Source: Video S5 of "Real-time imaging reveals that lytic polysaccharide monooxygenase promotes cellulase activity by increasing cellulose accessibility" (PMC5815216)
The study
The authors use high-speed atomic force microscopy (AFM) in liquid, with enzymatic assays, to study how TrAA9A, a lytic polysaccharide monooxygenase (LPMO) from Trichoderma reesei, and a cellobiohydrolase interact with bacterial microcrystalline cellulose (BMCC) made by Gluconacetobacter xylinus.

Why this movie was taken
It follows a BMCC ribbon during incubation with TrAA9A alone, without cellulase. No living cells or fluorescent labels are present. Single panel, AFM height channel ("Height Sensor"): colour reports height, from black (-10 nm) through brown and gold to white (40 nm), a fixed 50 nm range. TrAA9A is predicted to be about 6 nm in diameter. Cellulose lies on a poly-lysine-coated glass slide at room temperature. Scale bar 190 nm. Recorded at 128 x 64 pixels and a 17 Hz scan rate, for about 2 h in total; playback about 650 times actual speed. No clock is printed; the exact interval between movie frames and the delay after enzyme addition are not stated.

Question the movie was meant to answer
What, if anything, happens on and to the surface of the cellulose ribbon over time with TrAA9A present?

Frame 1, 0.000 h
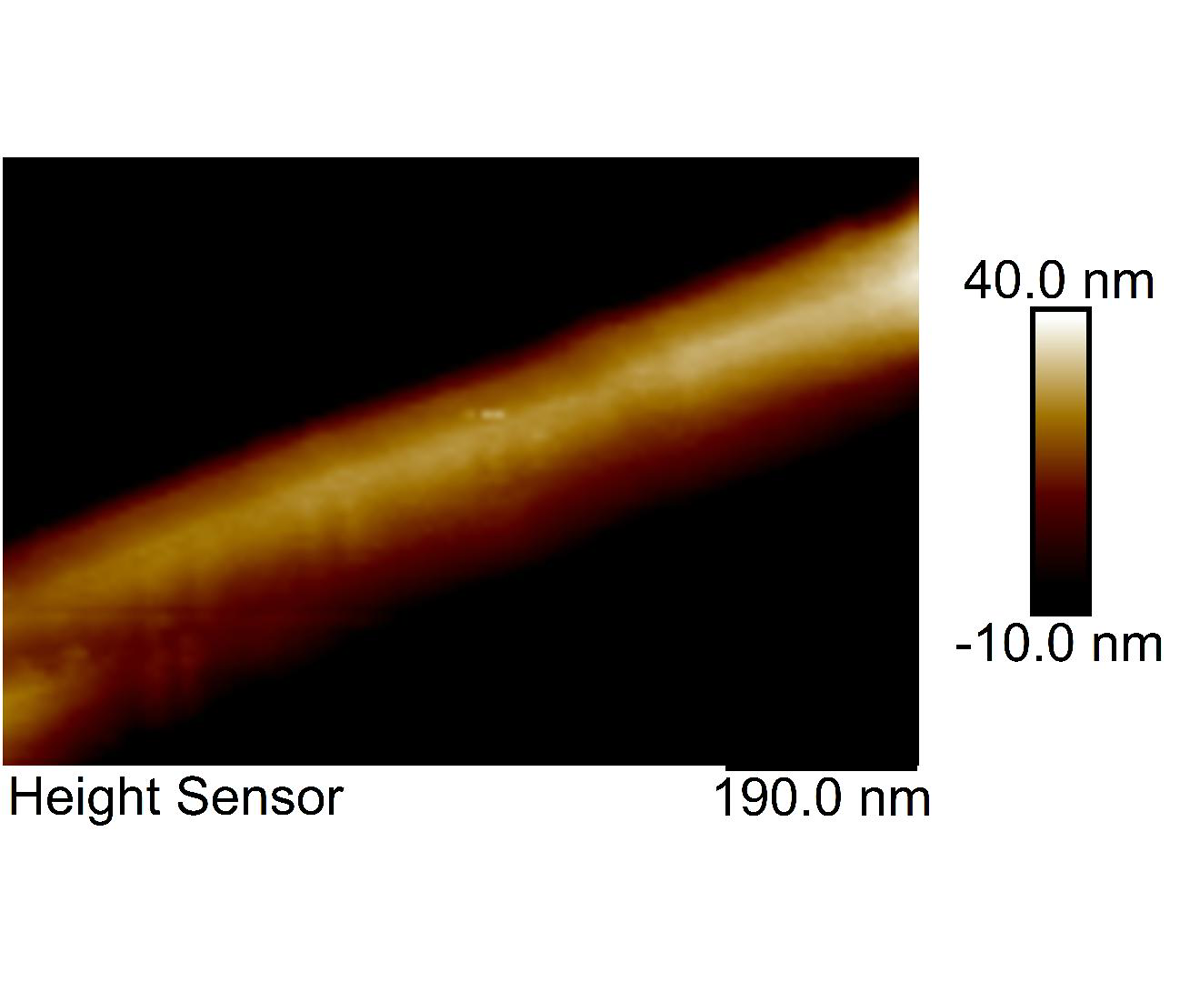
The specimen is one ribbon of bacterial cellulose, a bundle of microfibrils in which parallel glucan chains pack into crystals held by hydrogen bonding and stacking. That packing hides most glycosidic bonds from enzymes. TrAA9A is a copper LPMO: with a reductant and an oxygen co-substrate, such enzymes are known to bind flat crystalline faces and cleave chains oxidatively in place, making new chain ends and disrupting local packing without having to thread a chain end as a cellobiohydrolase does. With no cellulase here, the movie asks whether TrAA9A alone visibly binds, roughens, thins or splits the ribbon.

At this first time point the ribbon is intact: a continuous ridge, roughly 180 nm across including tip broadening, with a crest mostly 20-30 nm high that rises toward 40 nm at one end. Its gentle slopes and lengthwise crest fit laterally bundled microfibrils, and at the thinner end a second raised strand lies alongside, probably a neighbouring bundle joining or leaving. I see no gap or obvious pit. A short raised streak on the flank may be a TrAA9A molecule briefly under the tip, but it spans about one scan line, so tip noise is equally possible. Because the delay after enzyme addition is unknown, this may not be an untouched surface.

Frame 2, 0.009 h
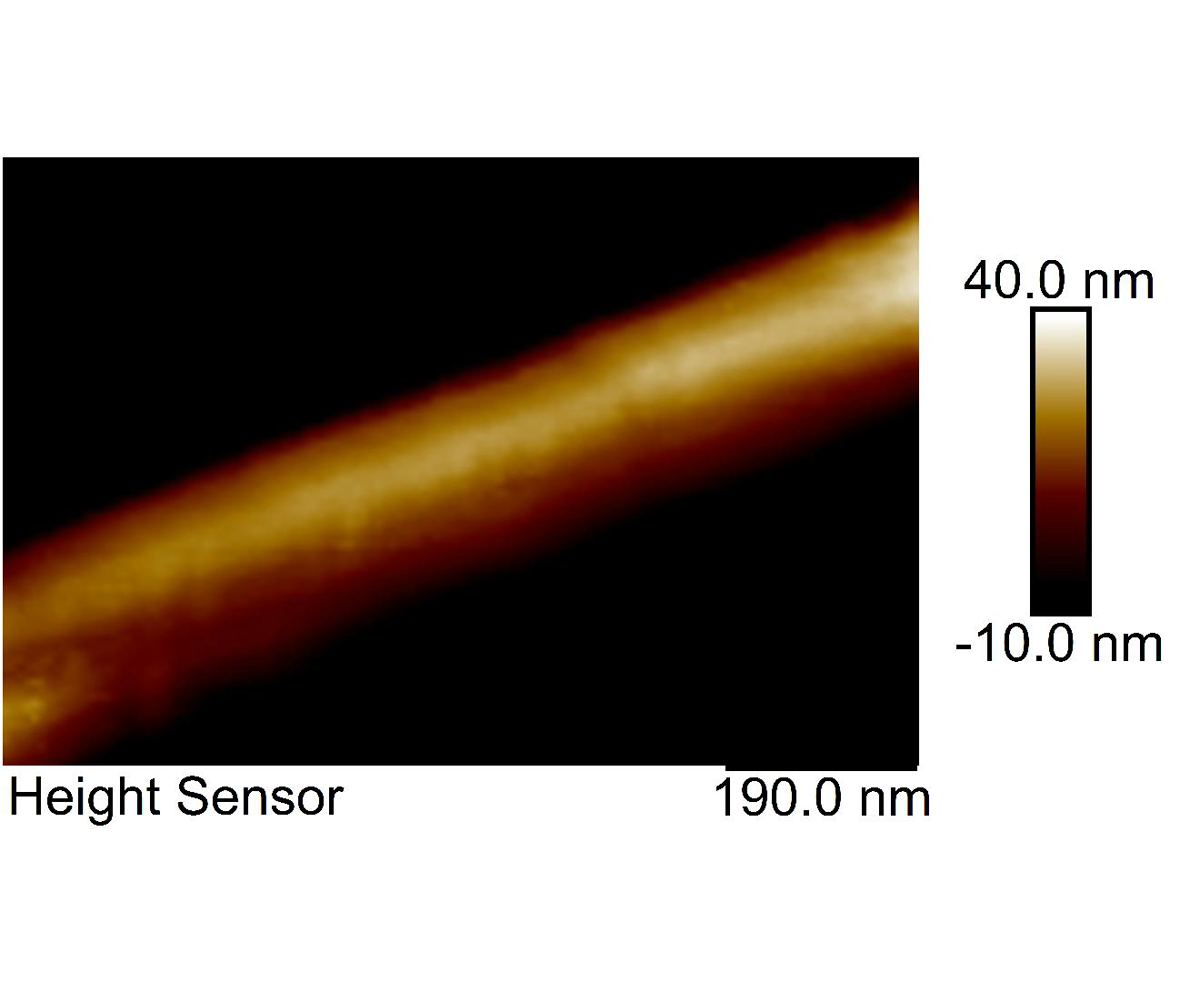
The ribbon holds its structure over this roughly half-minute step: its crest, flanks and overall height are essentially unchanged, with no new gap, pit or loosened microfibril. That is unsurprising if TrAA9A is acting. A single oxidative cut breaks one bond in one glucan chain, and neighbouring chains probably still hold the cut ends in the crystal, so early cleavage could pass without any height change the tip can resolve.

The short raised streak on the flank is gone. A TrAA9A molecule that bound briefly and left, or was pushed off by the tip, would look like this, but so would a one-line tip glitch, so it does not establish binding. The side strand at the thinner end now carries a small raised spot and a slightly altered outline. An enzyme-sized particle or a loosely held microfibril shifting under the tip could explain it, but the change is close to scan noise and needs to persist before it counts as an event.

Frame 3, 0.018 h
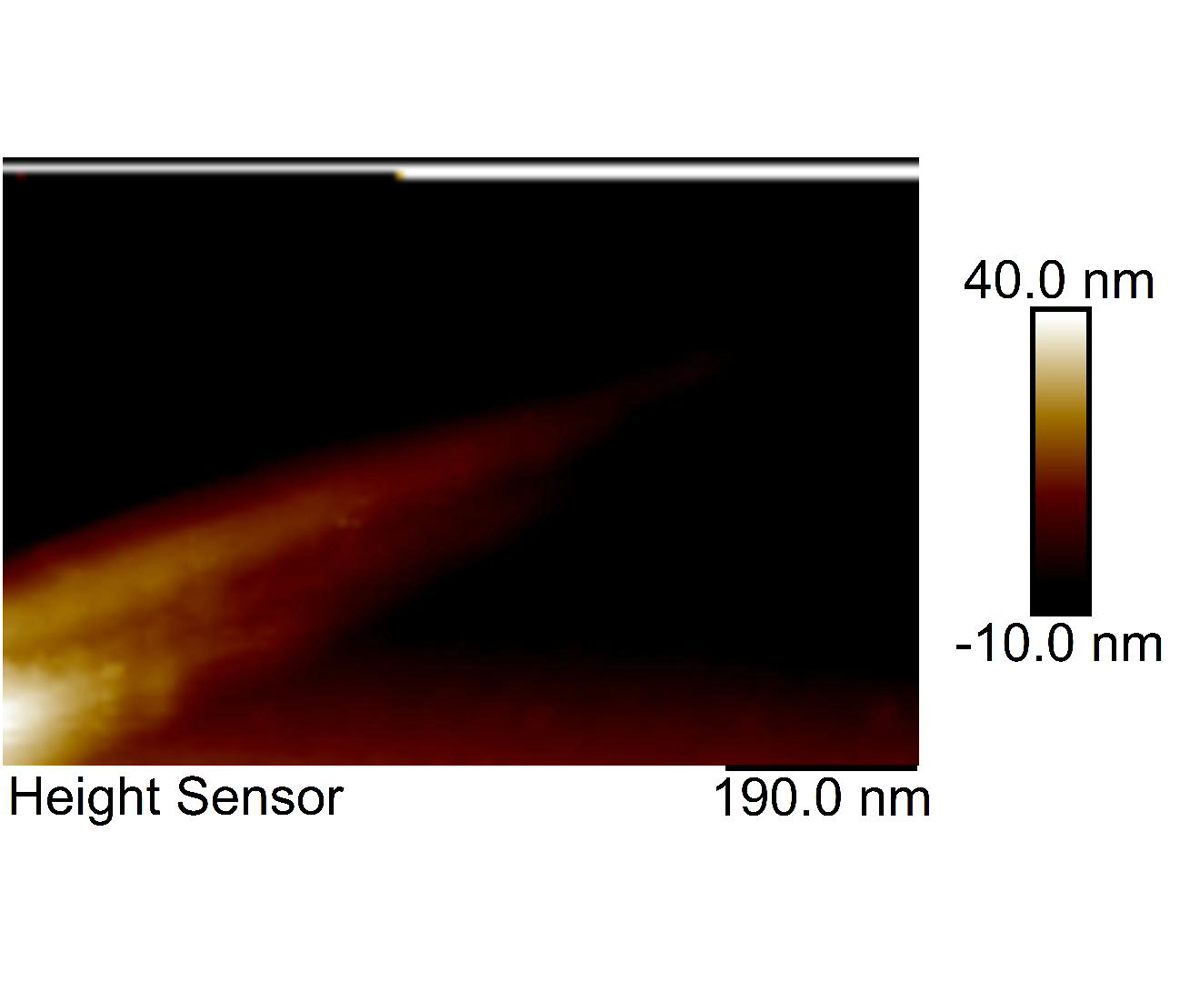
The ribbon probably has not been degraded here, even though one end seems to have tapered away to nothing within about half a minute. TrAA9A cuts single bonds in place. Even at the 8.5 cuts per second measured for it on bacterial microcrystalline cellulose supplied with hydrogen peroxide, each cut released only about three glucose units on average (PMC8528726). Erasing tens of nanometres of crystal across hundreds of nanometres this fast is therefore implausible, and no fragments or frayed microfibrils appear.

The bare glass argues the same way: beside the ribbon it now reads many nanometres higher, while the ribbon's far end has sunk below the height range. Off-scale scan lines at the start of this image suggest a tracking fault that tilted the height levelling. The remaining ribbon keeps its position and direction, as expected if the bundle is still in place.

The side strand's apparent rise to about 40 nm is probably the same tilt, so it neither supports nor rules out enzyme binding there. Recovery of the full ridge would confirm that the cellulose survived.

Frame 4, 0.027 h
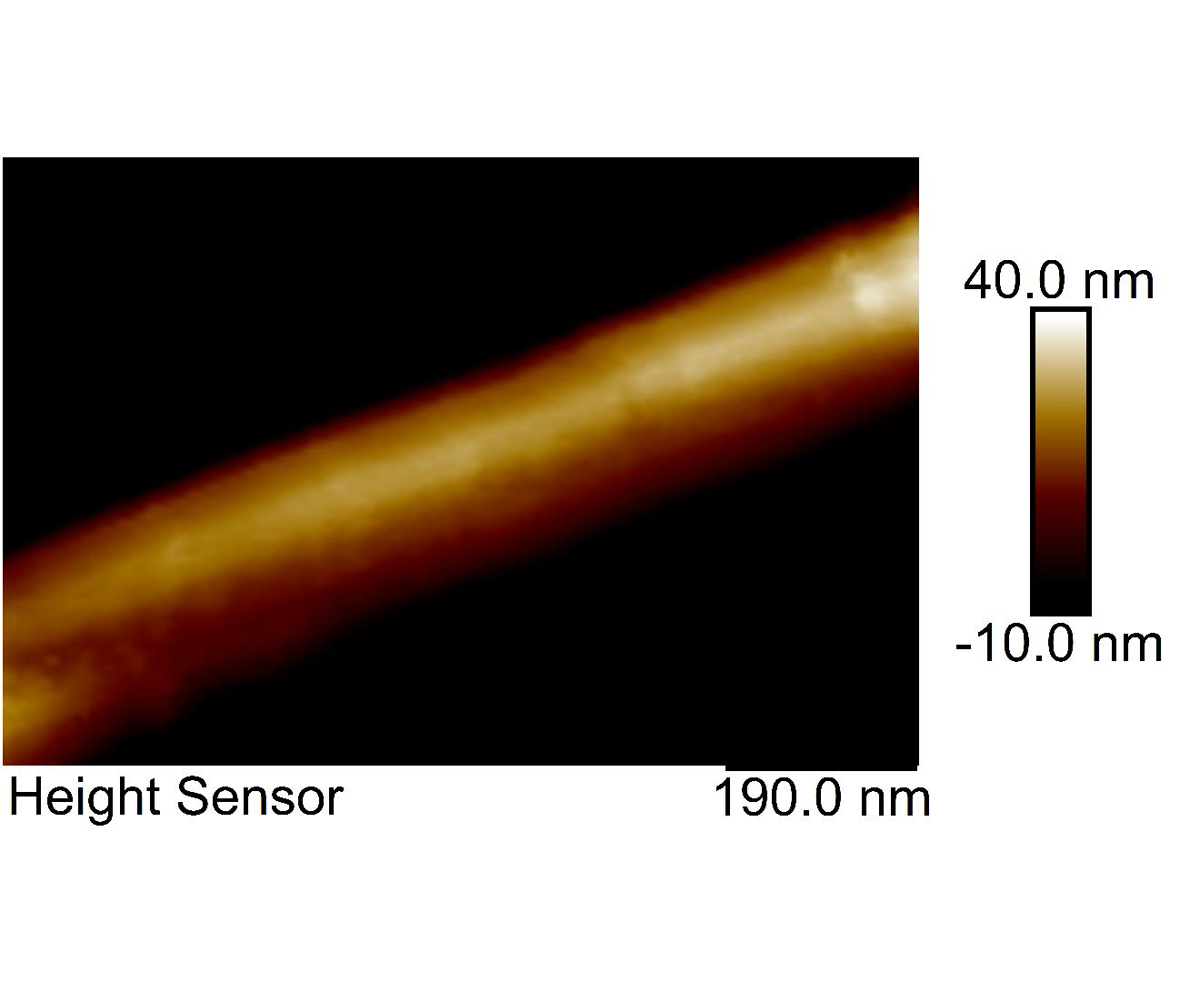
The ribbon survived intact: its full length is back, with a continuous crest again mostly 20-30 nm high, unbroken flanks and the same course. Cellulose chains stripped from a crystal could not repack into the same bundle within half a minute, so this return confirms that the apparent tapering was a height-levelling fault, not oxidative degradation. The side strand has dropped back as well, so its rise was part of that fault.

At the thicker end, a compact bump reaching roughly 35 nm stands a few nanometres above the crest, with a smaller raised patch beside it on the flank. A bound TrAA9A molecule or small cluster, about 6 nm tall and broadened sideways by the tip, would fit. However, this end was already the highest part of the ribbon, so a knot or crossing of microfibrils fits too. If the bump moves or leaves while the crest beneath stays put, bound enzyme becomes more likely. I see no pit or split that would show cleavage.

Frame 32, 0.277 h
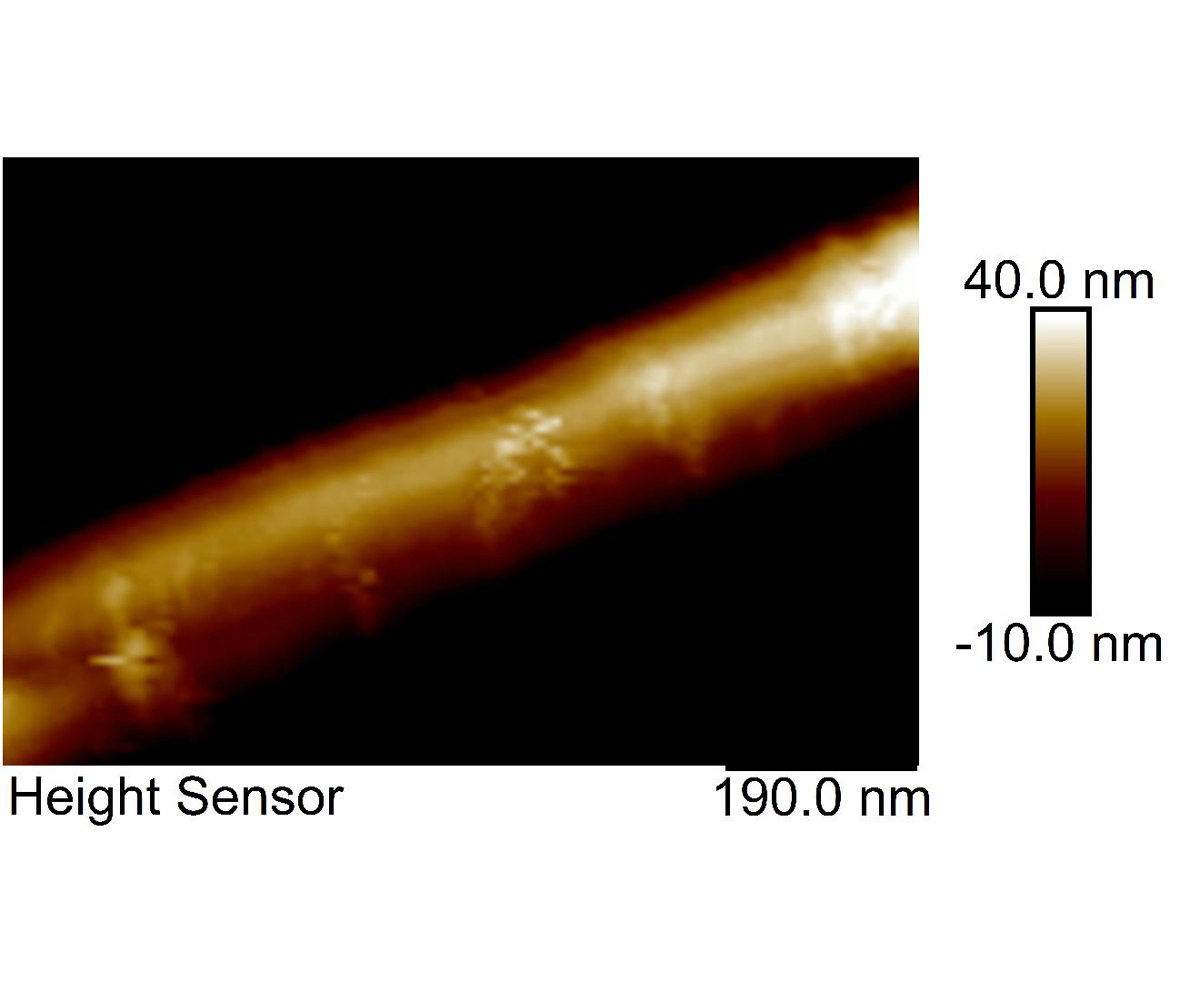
TrAA9A is probably collecting on the ribbon at a few favoured sites, while the cellulose core stays intact. A small bump near the thinner end, present by 0.07 h, persists, and another patch flickers mid-ribbon. Between about 0.20 and 0.23 h, a lump roughly 50 nm across appears on the flank by the side strand and remains. Now at least four rough patches stand above the surface, some running down the flank, with smooth crest between them.

Recurrence at the same sites argues against random tip noise and suggests locally accessible or disordered cellulose that holds enzyme better. The larger patches exceed one 6 nm molecule even with tip broadening, so they may be enzyme clusters, or microfibrils loosened by cleavage. Their jagged, streaky texture suggests that the material moves under the tip. The thicker-end bump has changed shape and spread, which weakens the fixed-knot reading, although height there is now off-scale. I see no thinning or splitting, so cleavage remains unproven.

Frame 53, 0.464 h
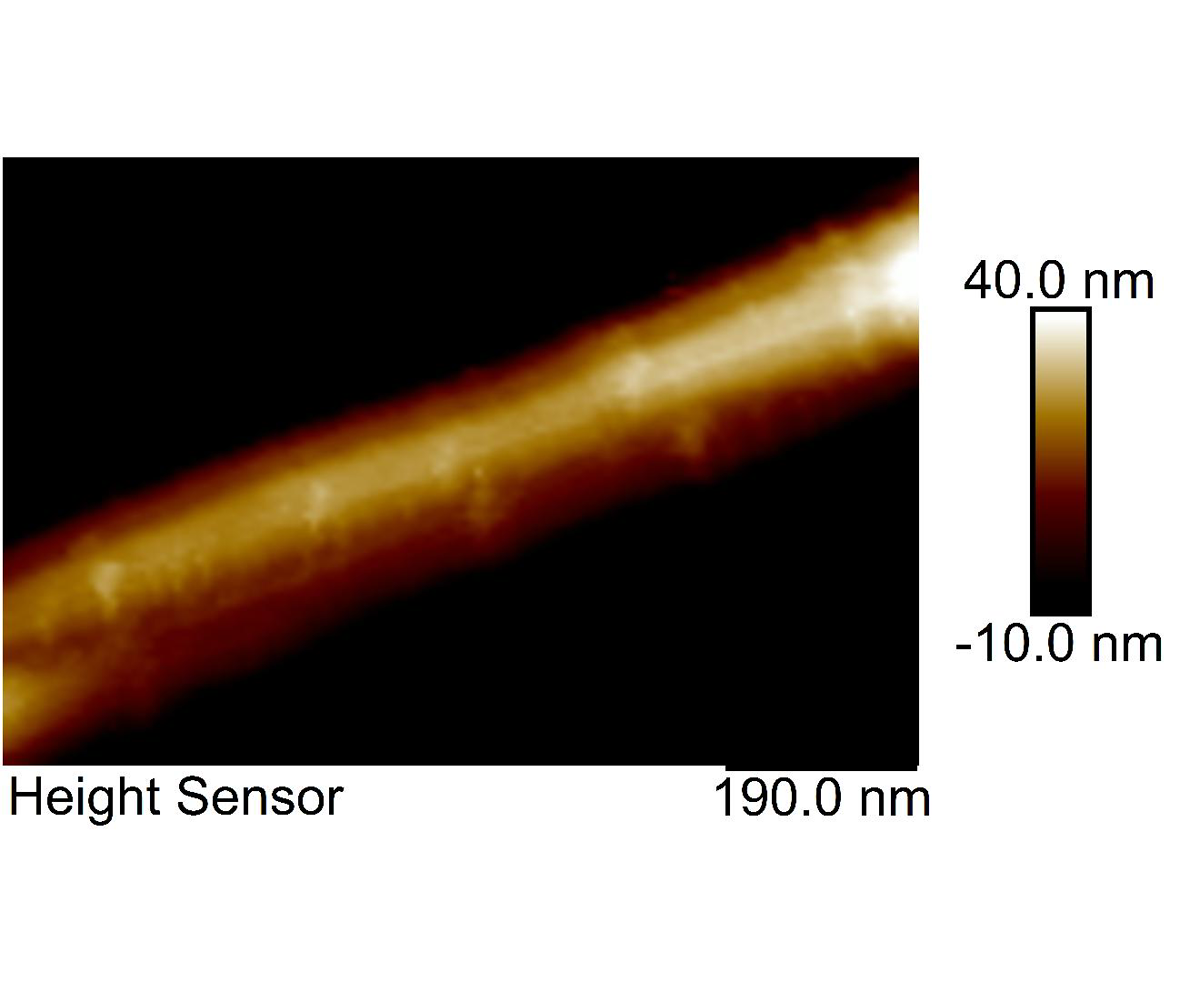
TrAA9A, if that is what the raised material is, now seems to be in two states: loose clusters that come and go, and small deposits that hold a site. The large lump beside the side strand, about 15 nm tall and 55 nm across, was intact at 0.330 h and gone one scan later. It stood more than two enzyme diameters high, so it was a cluster, debris or a lifted microfibril, not one molecule. Only fainter, shifting material revisited the site, and it has almost cleared now. The jagged mid-ribbon patch also broke down into small bumps. The flank beneath shows no pit, so material detaching, perhaps swept off by the tip, fits better than loss of ribbon cellulose. Accumulation has not been steady.

The small bump near the thinner end remains. Another between it and mid-ribbon has kept to its site since about 0.34 h, though its outline kept changing, and at 0.455 h a brighter lump about 9 nm tall sat beside it for a single scan. Each is about 25-30 nm wide, plausible for one or a few TrAA9A molecules after tip broadening. Single molecules of other LPMOs stay on cellulose for about a minute or less (PMC5638905, PMC12699106), so a bump lasting many minutes suggests enzymes exchanging at one accessible site, or a locally lifted microfibril. The crest and width show no clear loss, so cleavage is still not shown.

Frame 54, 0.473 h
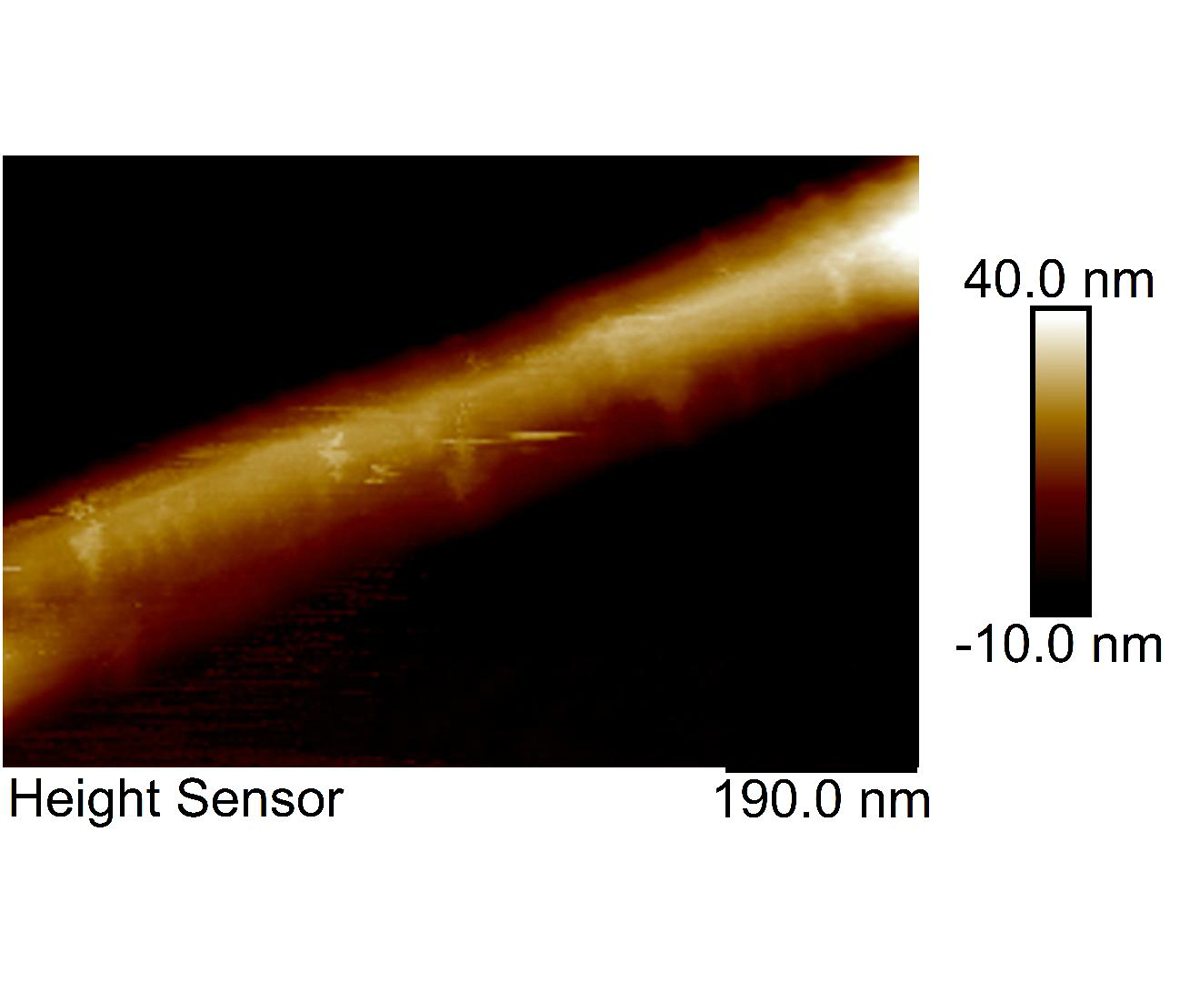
The ribbon stays intact, and one of the deposits I called fixed now looks mobile. The whole bundle lies about 40 nm from its previous place, and most surface marks moved with it: the bump near the thinner end, the two flank patches and the mark by the thicker end. A common offset like that points to stage drift or re-positioning, not cellulose movement, and it ties these features to sites on the ribbon.

The exception is the bump between the thinner end and mid-ribbon. After allowing for the offset, it sits roughly 35 nm further along toward the thicker end, with ragged fragments beside it. Bound TrAA9A sliding, being dragged by the tip, or leaving while another molecule binds nearby would all fit, and any of these suits adsorbed material better than a fixed microfibril defect. This scan is noisier, so the new position needs to persist. The thin mid-ribbon streaks are probably tip noise, and I see no pit or split.

